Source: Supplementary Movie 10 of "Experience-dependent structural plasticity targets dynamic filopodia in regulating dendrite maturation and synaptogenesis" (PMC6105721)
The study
The authors image ventral lateral neurons (LNvs), which receive input from larval photoreceptors, in brain explants, and test how age, light exposure and selected genes relate to dendrite branch movement, synapse formation and dendrite size.

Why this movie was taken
It is the knockdown half of a pair; the other movie is the control without the RNAi. One LNv, 120 h after egg laying, from a larva raised in 12 h light:12 h dark, expresses Dicer2 and RNAi against Amphiphysin (Amph), a BAR-domain protein, in LNvs (pdf>Dicer2, AmphRNAi; CD8:GFP). Red is membrane-tagged CD8:GFP, shown in false colour. White spots are branch tips, marked manually and tracked in 3D; coloured lines are their tracks, coded by time (colour bar, bottom right). Single panel of maximum-intensity projections of two-photon stacks, 1 min apart; ten time points played twice (20 frames). The printed clock runs from 0:00:00 to 0:00:09; its last digits count 1 min frames. Scale bar 5 µm.

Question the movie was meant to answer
How do the dendrite branch tips of an LNv with Amph knocked down behave over about 10 min, compared with a control neuron?

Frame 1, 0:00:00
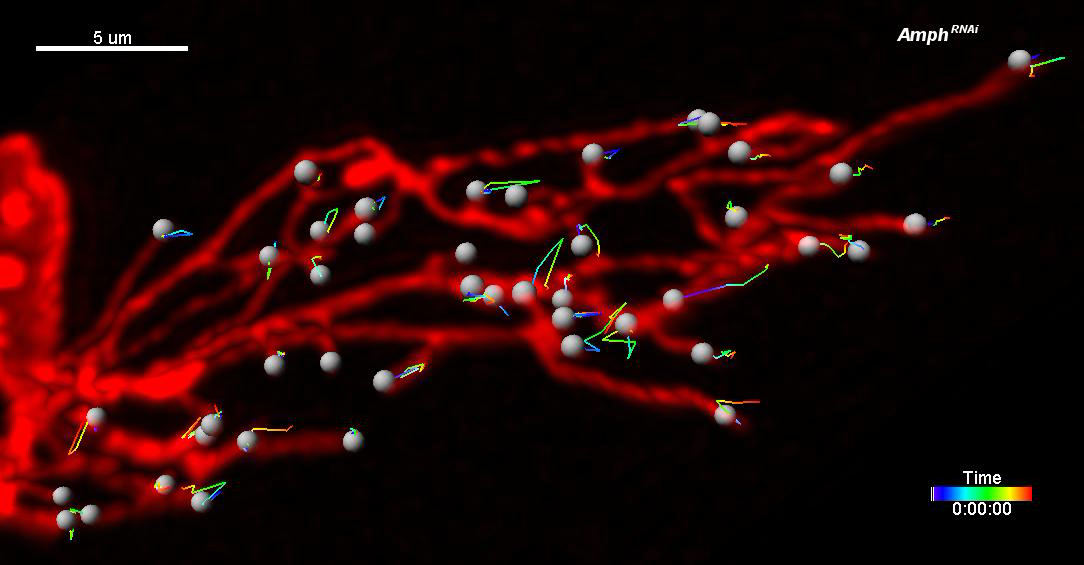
This LNv is a PDF-expressing clock neuron whose dendrites collect input from the larval photoreceptors; in larvae such dendrites receive both photoreceptor types (PMC5577918). CD8:GFP outlines its membrane: part of the cell body, with bright patches that are probably internal membranes, lies beside the base of the arbor, from which branches divide into a loose spray of finer twigs. In developing neurons generally, such twigs can lengthen as actin assembles and membrane is added at the tip, and shorten when this balance reverses, sampling nearby axons for synaptic partners. Stable contacts are thought to help retain a branch.

Amph binds and curves membrane through its BAR domain, so losing it could disturb tip shape, membrane trafficking or the coupling of membrane to actin. The experiment asks whether tips still explore normally without it. The marker reports neither Amph loss nor synapses.

At this start point, late in larval life, the neuron labelled Amph RNAi has an extended, branched arbor, with some forty marked tips on both short side twigs and long terminal branches. The full tracks are already drawn: many tips will stay within about 1 µm, several doubling back, while a few travel 2–3 µm. Tips therefore remain motile, but unequally so. Whether that is less than normal needs a separate control cell, because the deposited control movie appears to show this same neuron and its tracks from the opposite side.

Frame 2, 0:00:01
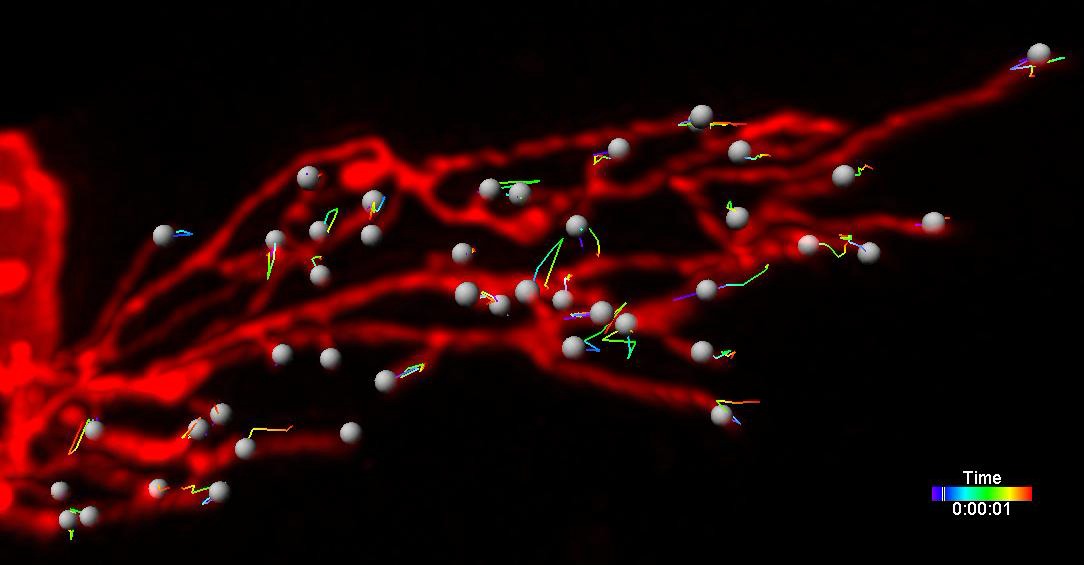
Over this first minute a minority of tips account for most of the movement, while the supporting branches hold their layout. Several tips at the far edge of the arbor advance: the outermost moves about 0.7 µm and a neighbouring long terminal branch about 0.6 µm, with CD8:GFP-labelled membrane following both, so these are probably true extensions. Two tips deeper in the arbor shift further, just over 1 µm, though overlapping twigs in the projection hide whether they grew or swung sideways. One short side twig instead draws about 0.4 µm toward its parent branch. Many other tips barely move.

Because neighbouring tips behave differently, tissue drift is an unlikely explanation. Each tip probably sets its own balance of actin assembly, disassembly and membrane supply, with quiet tips perhaps held by contacts. Growth and retraction on this time scale therefore still occur in the Amph RNAi neuron, but one minute cannot show whether their rate or persistence is altered.

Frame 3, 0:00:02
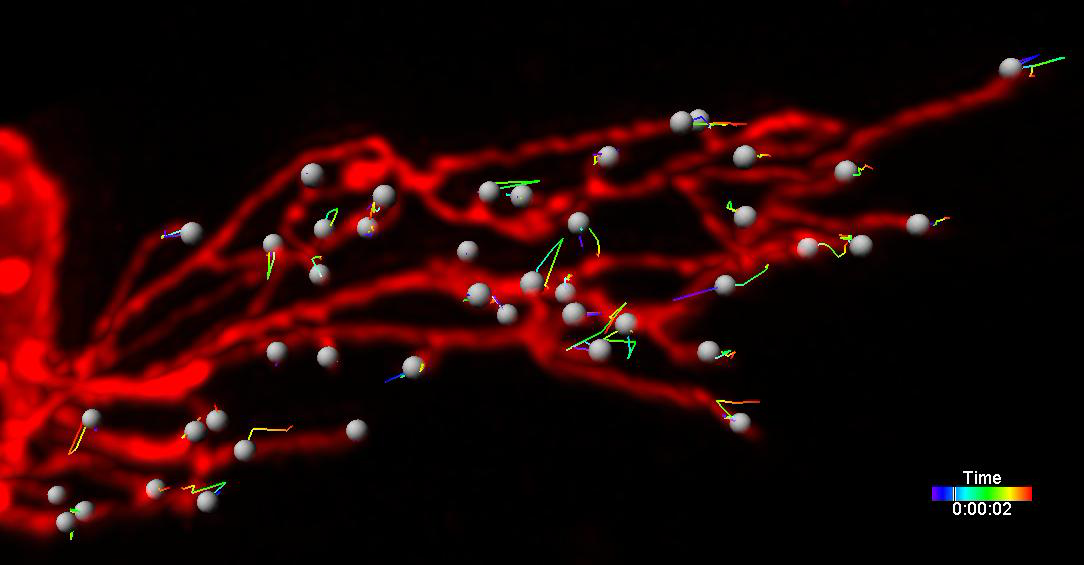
The gains of the first minute prove short-lived at the edge of the arbor: the outermost tip pulls back about 1 µm, slightly past where it began, and a neighbouring long terminal branch gives up some 0.5 µm, most of its gain. CD8:GFP-labelled membrane withdraws with the outermost tip, so this is a real retraction. In mid-arbor, one tip undoes most of its first jump, and a short side twig below these branches moves about 1 µm toward its parent.

Other tips do the opposite. The branch ending at the lower edge lengthens by roughly 0.7 µm, with membrane reaching farther beneath it. A slender twig near the cell body, standing clear of its neighbours, adds about 0.9 µm of labelled membrane that bends over sideways from its former end, so it has grown rather than swung.

Such reversals suggest that actin support at a tip can switch from assembly to disassembly or pulling within a minute, probably when no contact secures the new length. The main branches hold their layout, so exploration costs little net arbor size. Tips in this neuron can therefore both extend and reverse; whether they do so at control rates remains open.

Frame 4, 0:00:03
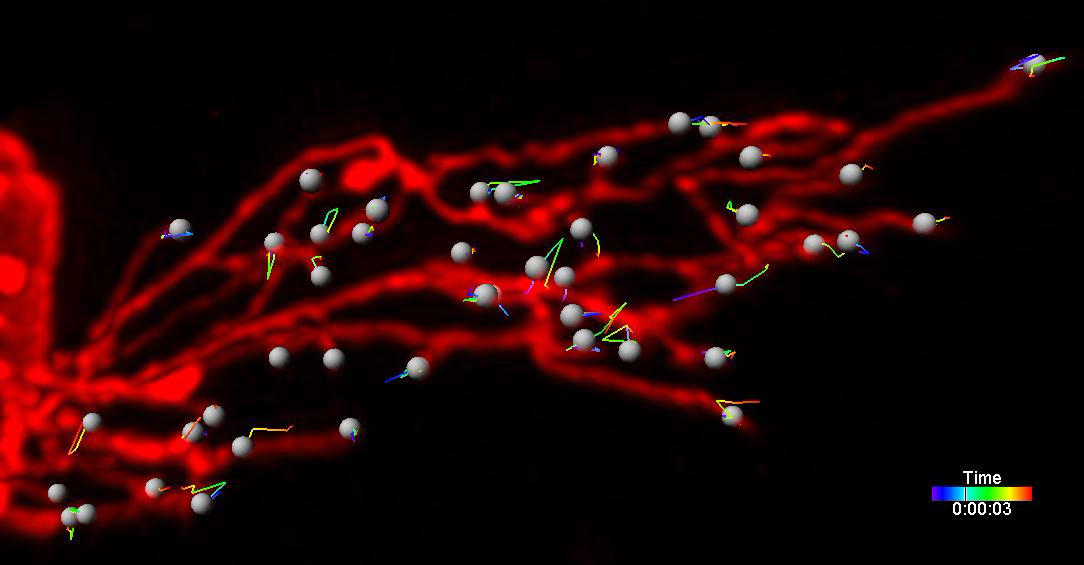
The outermost tip reverses again: after advancing and then withdrawing, it regains about 0.8 µm, with faint CD8:GFP-labelled membrane reaching out beneath it. Its supporting branch holds its course throughout, so only the last stretch is being remodelled. Actin there probably alternates between assembly and disassembly without a contact to settle it. Two recent extensions begin to fail instead: the lower-edge branch gives back roughly 0.3 µm, and the slender twig near the cell body loses about 0.4 µm, its bent end shortening too.

Movement is now strongest among the crowded twigs in mid-arbor. One tip shifts about 0.9 µm to overlie its neighbour, and another moves a similar distance away from the branch beside it. Overlap in the projection does not show that twigs touch, and some of these shifts may be bending rather than growth.

Because tips switch direction about as fast as they are sampled, net displacement underestimates their activity. In this neuron, repeated extension and retraction clearly persists; its rate relative to control is still unknown.

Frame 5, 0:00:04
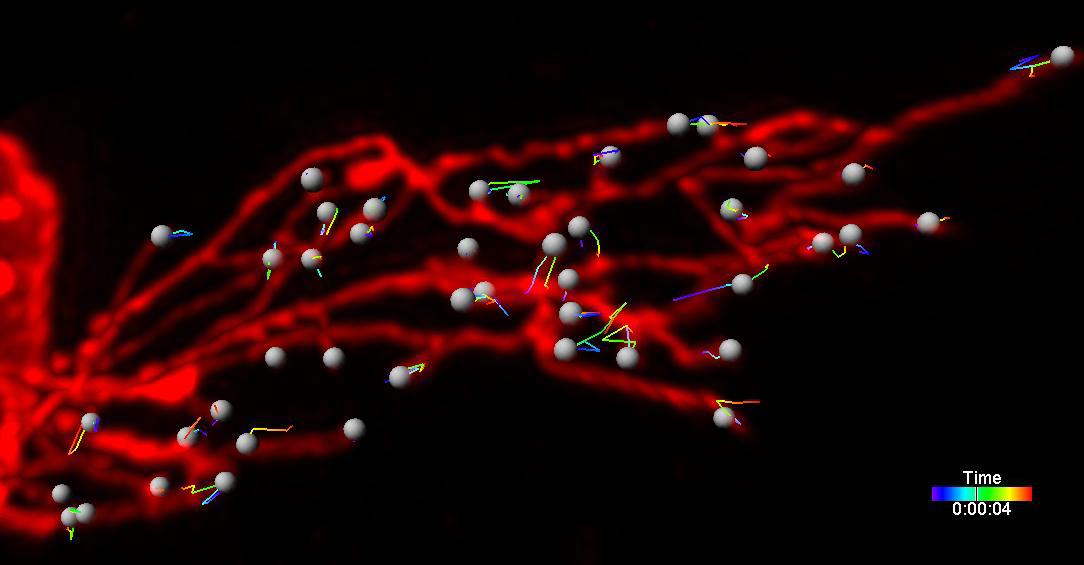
The outermost tip now keeps its direction instead of reversing: it advances about 0.9 µm more, the second gain in a row, and passes its earlier limit. CD8:GFP-labelled membrane extends faintly toward it, so this is probably true growth, with actin assembly and membrane supply outlasting the minute-scale switching seen before. Such a run could let a twig sample farther axons, but no contact is visible with this label.

Elsewhere the changes are mixed. The slender twig near the cell body draws back another 0.7 µm or so and its bent end disappears, returning it to its starting length: a whole probe made and withdrawn in about three minutes. A twig below the mid-arbor branches reaches about 0.7 µm away from its parent. A tip on the lowest branches near the cell body and one in mid-arbor each shift about 1 µm, and three short twigs between the cell body and mid-arbor shift 0.6–0.8 µm; overlap leaves growth and bending unresolved in these.

Growth and loss thus occur side by side while the main branches stay put. Tips of this neuron can sustain extension for at least two minutes; only a control cell could show whether such runs are unusual.

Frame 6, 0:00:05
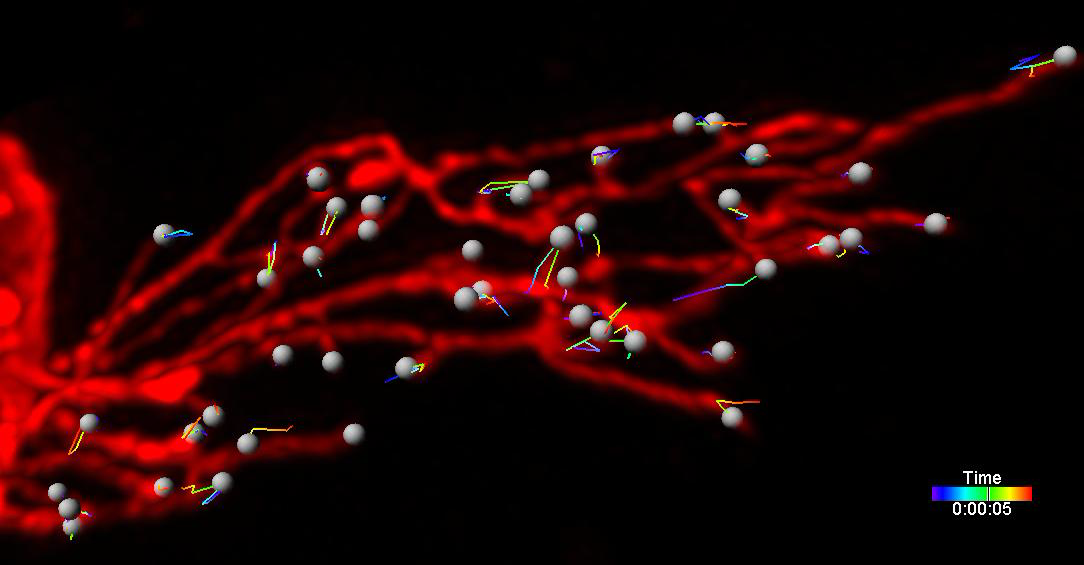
A mid-arbor tip beside the upper branches now throws out the largest single protrusion so far, about 2 µm within a minute. CD8:GFP-labelled membrane appears along its path where there was only background before, so this is a true extension, fast enough to suggest rapid actin assembly into a thin, filopodium-like twig.

The outermost tip stops advancing but keeps its two-minute gain instead of pulling back as it did earlier. Its actin and membrane supply may now be balanced, or a contact invisible with this label may hold it. The slender twig near the cell body, which had withdrawn, also stays at its starting length.

Two tips in the crowded patch move about 1.3 and 0.5 µm, where overlapping twigs leave a swing or bend as plausible as growth. A tip on the far side of that patch advances another 0.9 µm or so, lying about 3 µm from where its track began. Labelled membrane already ran along that route, so the tip may be sliding on or following an existing process.

Many remaining distal shifts are about 0.2 µm in one shared direction, probably slight tissue drift. Pauses, directed runs and sudden probes thus coexist in this neuron.

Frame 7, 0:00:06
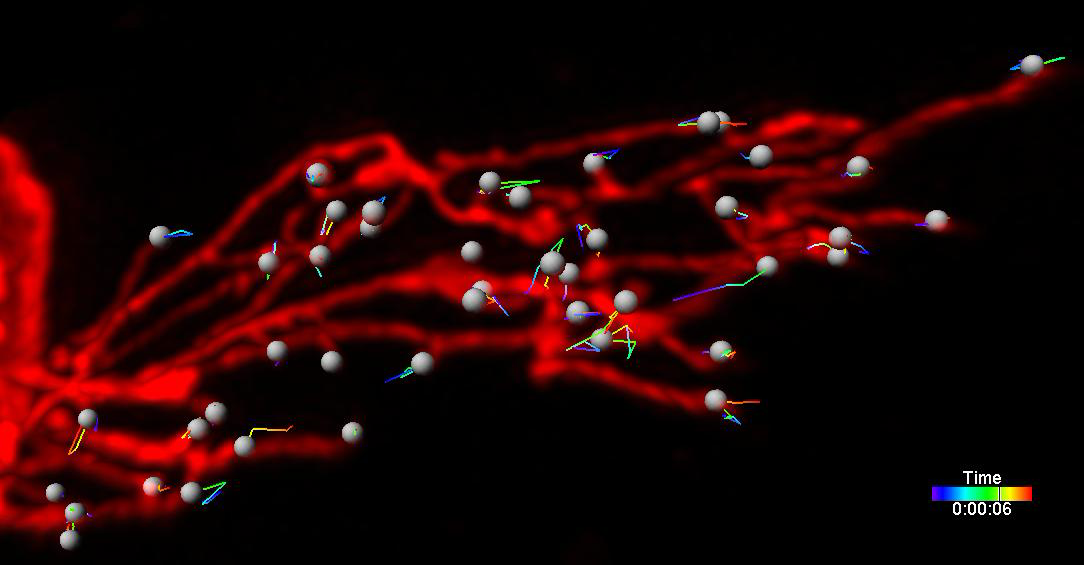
Retraction now dominates at several tips. The outermost one gives up about 1.1 µm, more than half of its two-minute run, and its CD8:GFP-labelled end withdraws too. The contact I suggested might be holding it is therefore less likely; its pause was probably only a brief balance between actin assembly and disassembly. The lower-edge branch shortens by roughly 0.9 µm, its hooked end disappearing with the tip, and a short mid-arbor side twig draws about 0.4 µm into its parent.

The tip beside the upper branches that had just shot out 2 µm returns about 1.7 µm, and the thread of labelled membrane behind it vanishes, so this was a transient protrusion that was built and withdrawn within about two minutes. A tip on the lowest branches near the cell body also moves back about 1 µm.

A long upper branch does the opposite and probably lengthens by about 0.8 µm, bringing its tip beside another; the projection cannot show whether they touch. Two tips in the crowded patch move just over 1 µm and swap sides, which remains ambiguous between growth and bending.

Because neighbours differ and the main branches hold, drift cannot explain these losses. In this neuron, even sustained extension can be undone within a minute.

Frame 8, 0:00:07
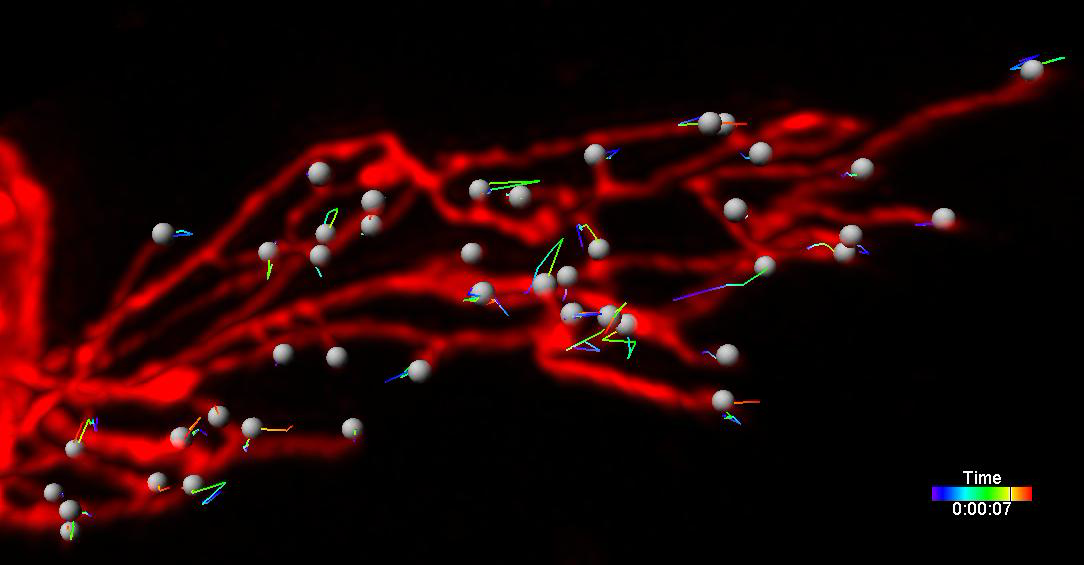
Remodelling moves back to short twigs, while the outermost tip stays at its shortened length and the lower-edge branch regains little. Nothing immediately rebuilds what they lost, so their actin assembly and disassembly are probably near balance again.

In mid-arbor, the tip that had made a long sideways excursion draws about 0.7 µm further back onto its parent branch, nearly to where it began: probing that apparently won no lasting hold. A short twig closer to the cell body likewise returns about 0.8 µm to its start. Two tips in the crowded patch shift about 0.7 and 1 µm in roughly opposite directions and end up close together. Opposite motion rules out drift, but overlapping CD8:GFP-labelled twigs hide whether they grew, bent or met.

Near the cell body, one tip moves about 1.1 µm to overlie a lower branch, and two more on the lower branches shift about 0.6 µm; each could be a length change or a swing. Several distal tips shift outward together by about 0.2 µm, more likely slight tissue movement than growth. Movement in this neuron thus passes between twigs while the main branches persist.

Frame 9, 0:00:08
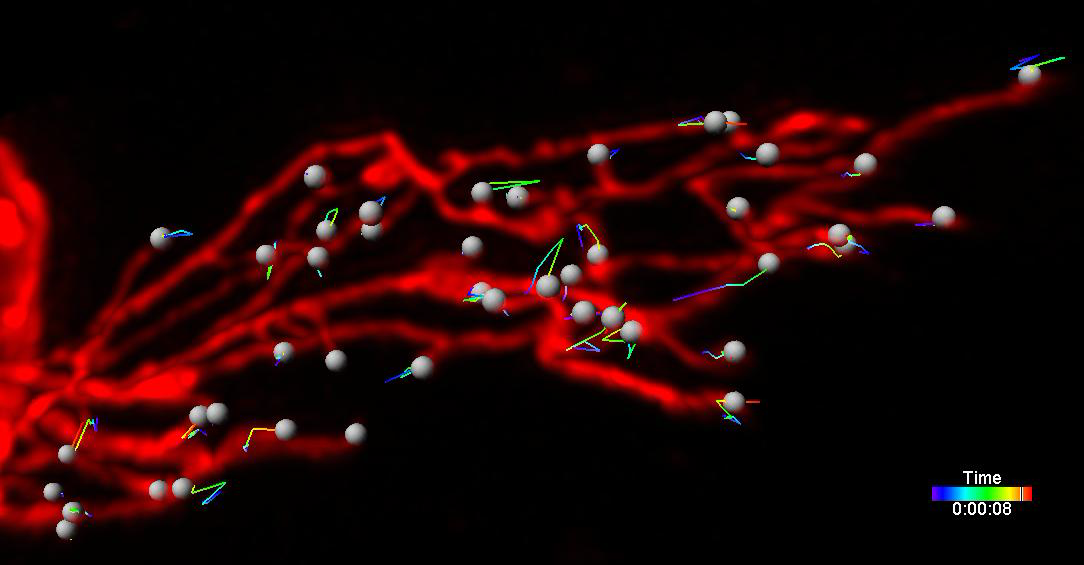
Movement resumes among the short twigs on the lower branches near the cell body, while most of the arbor only makes small adjustments. One tip there moves about 1.1 µm along a lower branch, and its neighbour shifts roughly 0.9 µm off that branch, ending beside another tip. Both may be renewed actin-driven protrusion, but CD8:GFP-labelled membrane beneath them is too crowded to separate growth from bending, or to show whether the neighbouring tips touch.

At the far side of the arbor, the lower-edge branch wins back about 0.4 µm of its earlier loss, heading outward on a new line rather than back along its former hooked end. The outermost tip does not recover and may shorten slightly more. Two tips with comparable retractions thus now differ, suggesting that each twig is regulated locally.

Many remaining distal tips shift slightly outward, while branches at the base of the arbor creep the other way, more likely slight tissue deformation than coordinated growth. Late in the recording, then, tips of this neuron still start new movements without visible rearrangement of the main branches.

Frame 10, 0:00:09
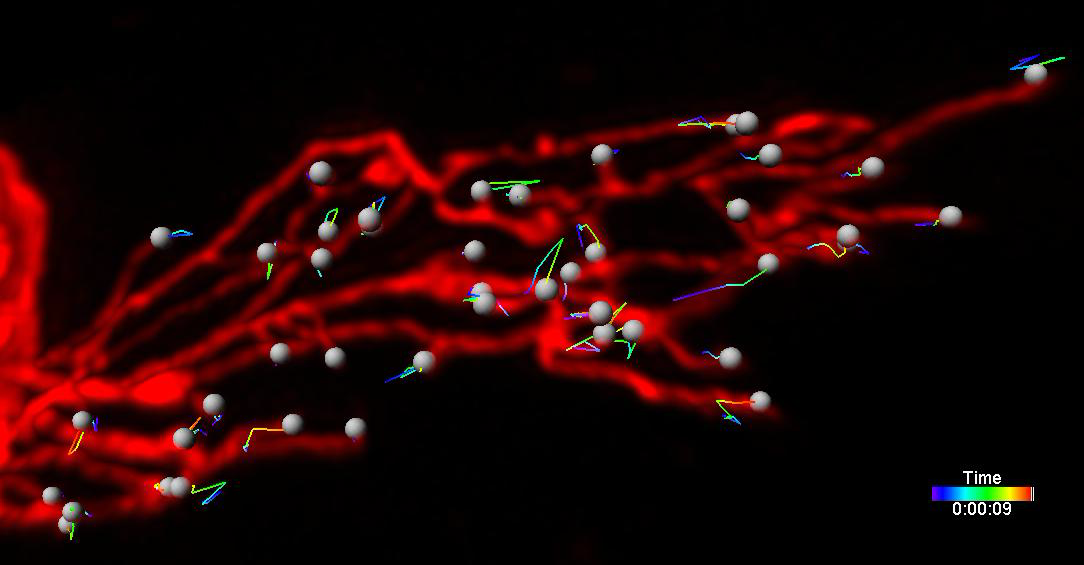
The dendrite is still remodelling at the last time point, now mainly by extension at two distal branches. The lower-edge branch lengthens by about 0.9 µm, passing its earlier limit along its new, straighter course, and CD8:GFP-labelled membrane reaches farther with the tip, so this is probably actin-driven growth. One long upper branch advances about 1.1 µm past its neighbour, which moves little more than the surrounding tissue; the pair overlaps, but their drawn tracks support one mover rather than two.

Near the cell body, recent movements are undone instead: one tip returns about 1.2 µm to its starting side, and another falls back some 0.9 µm onto its branch. In the crowded mid-arbor, two tips shift roughly 0.6 µm and end up close together; growth or bending fits.

The outermost tip moves only about 0.2 µm outward, as do the shaft beneath it and several distal neighbours, which suggests tissue drift rather than regrowth.

Over nine minutes, this neuron keeps its main branches while tips repeatedly extend and reverse. Amph loss, if this cell carries it and the knockdown is effective, does not abolish motility; a change in rate needs a separate control neuron.

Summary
The LNv dendrite collects photoreceptor input through a lasting framework of main branches bearing fine twigs, which leave the arbor base beside the cell body. Its tips extend and withdraw, probably as actin assembly and membrane supply shift locally, while this framework persists. At 0:00:00 about forty tips are marked. The outermost advances 0.7 µm, withdraws about 1 µm by 0:00:02, gains 1.8 µm by 0:00:04, and loses 1.1 µm at 0:00:06. A slender twig near the cell body grows 0.9 µm by 0:00:02 and is back to its starting length by 0:00:04. One mid-arbor twig shoots out 2 µm at 0:00:05 and has withdrawn by 0:00:07; another mid-arbor tip, also about 2 µm out at 0:00:05, is near its start by then. One tip instead travels about 3 µm by 0:00:05 and stays through 0:00:09. The lower-edge branch loses about 0.9 µm at 0:00:06, then advances about 1.3 µm on a new line by 0:00:09.

The branch layout persists, but the arbor stretches: distal forks and shafts move outward by about 1 µm while the arbor base creeps about 0.4 µm the other way. Net displacement at the far edge therefore overstates growth; the outermost tip ends about 0.5 µm farther out, yet shorter relative to the shaft carrying it.

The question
The movie describes tip behaviour but, with its deposited partner, cannot answer the comparison. Tips extend, pause, reverse and occasionally make sustained runs; comparing 0:00:02, 0:00:05 and 0:00:07 shows this best. CD8:GFP-labelled membrane follows the outermost tip, the lower-edge tip, the slender twig and the 2 µm mid-arbor probe, supporting real length changes, whereas crowded mid-arbor shifts may be bending or sliding. Many tips show little movement beyond the shared tissue shift.

The deposited control movie, labelled Dicer, appears to be this same neuron seen from the opposite side: branches, tip tracks and minute-by-minute steps match. One of the two labels is therefore probably misplaced, and the movies cannot tell which. If this is the knockdown cell, Amph RNAi does not abolish motility; if not, the movie says nothing about Amph. Two other 120 h light:dark neurons, not matched in genotype, give 9% and 19% of tip steps above 0.5 µm per minute, against about 18% here, so this cell is not obviously unusual. A verdict needs the true partner movie, more neurons, proof of knockdown and drift-corrected 3D tracks. One-minute sampling also misses faster reversals.

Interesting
First, several excursions in different directions peak at or near 0:00:05 and have reversed by 0:00:07. This could reflect a neuron-wide signal such as calcium. Sample motion cannot produce the 2 µm thread of new membrane, but chance timing is at least as likely as a shared signal. Confidence is low. Faster imaging with a calcium reporter and a second membrane marker in neighbouring cells would test it.

Second, the tip that travels about 3 µm stops beside another branch and stays there for four minutes. It may have gained a stabilising contact, but labelled membrane already lay along its route at the start, so it may have slid along, or been tracked along, an existing process. I am fairly sure of the pause, unsure of its cause. Labelled photoreceptor axons and synaptic markers, viewed in 3D, would help.

Third, the lower-edge branch withdraws its hooked end and then regrows in a different direction instead of retracing it. Losing one contact and following another substrate would explain this, but so would an intrinsic change in where actin assembles. I am fairly confident of the change in direction, not of its cause. Imaging F-actin in the tip together with labelled neighbouring axons would separate these.

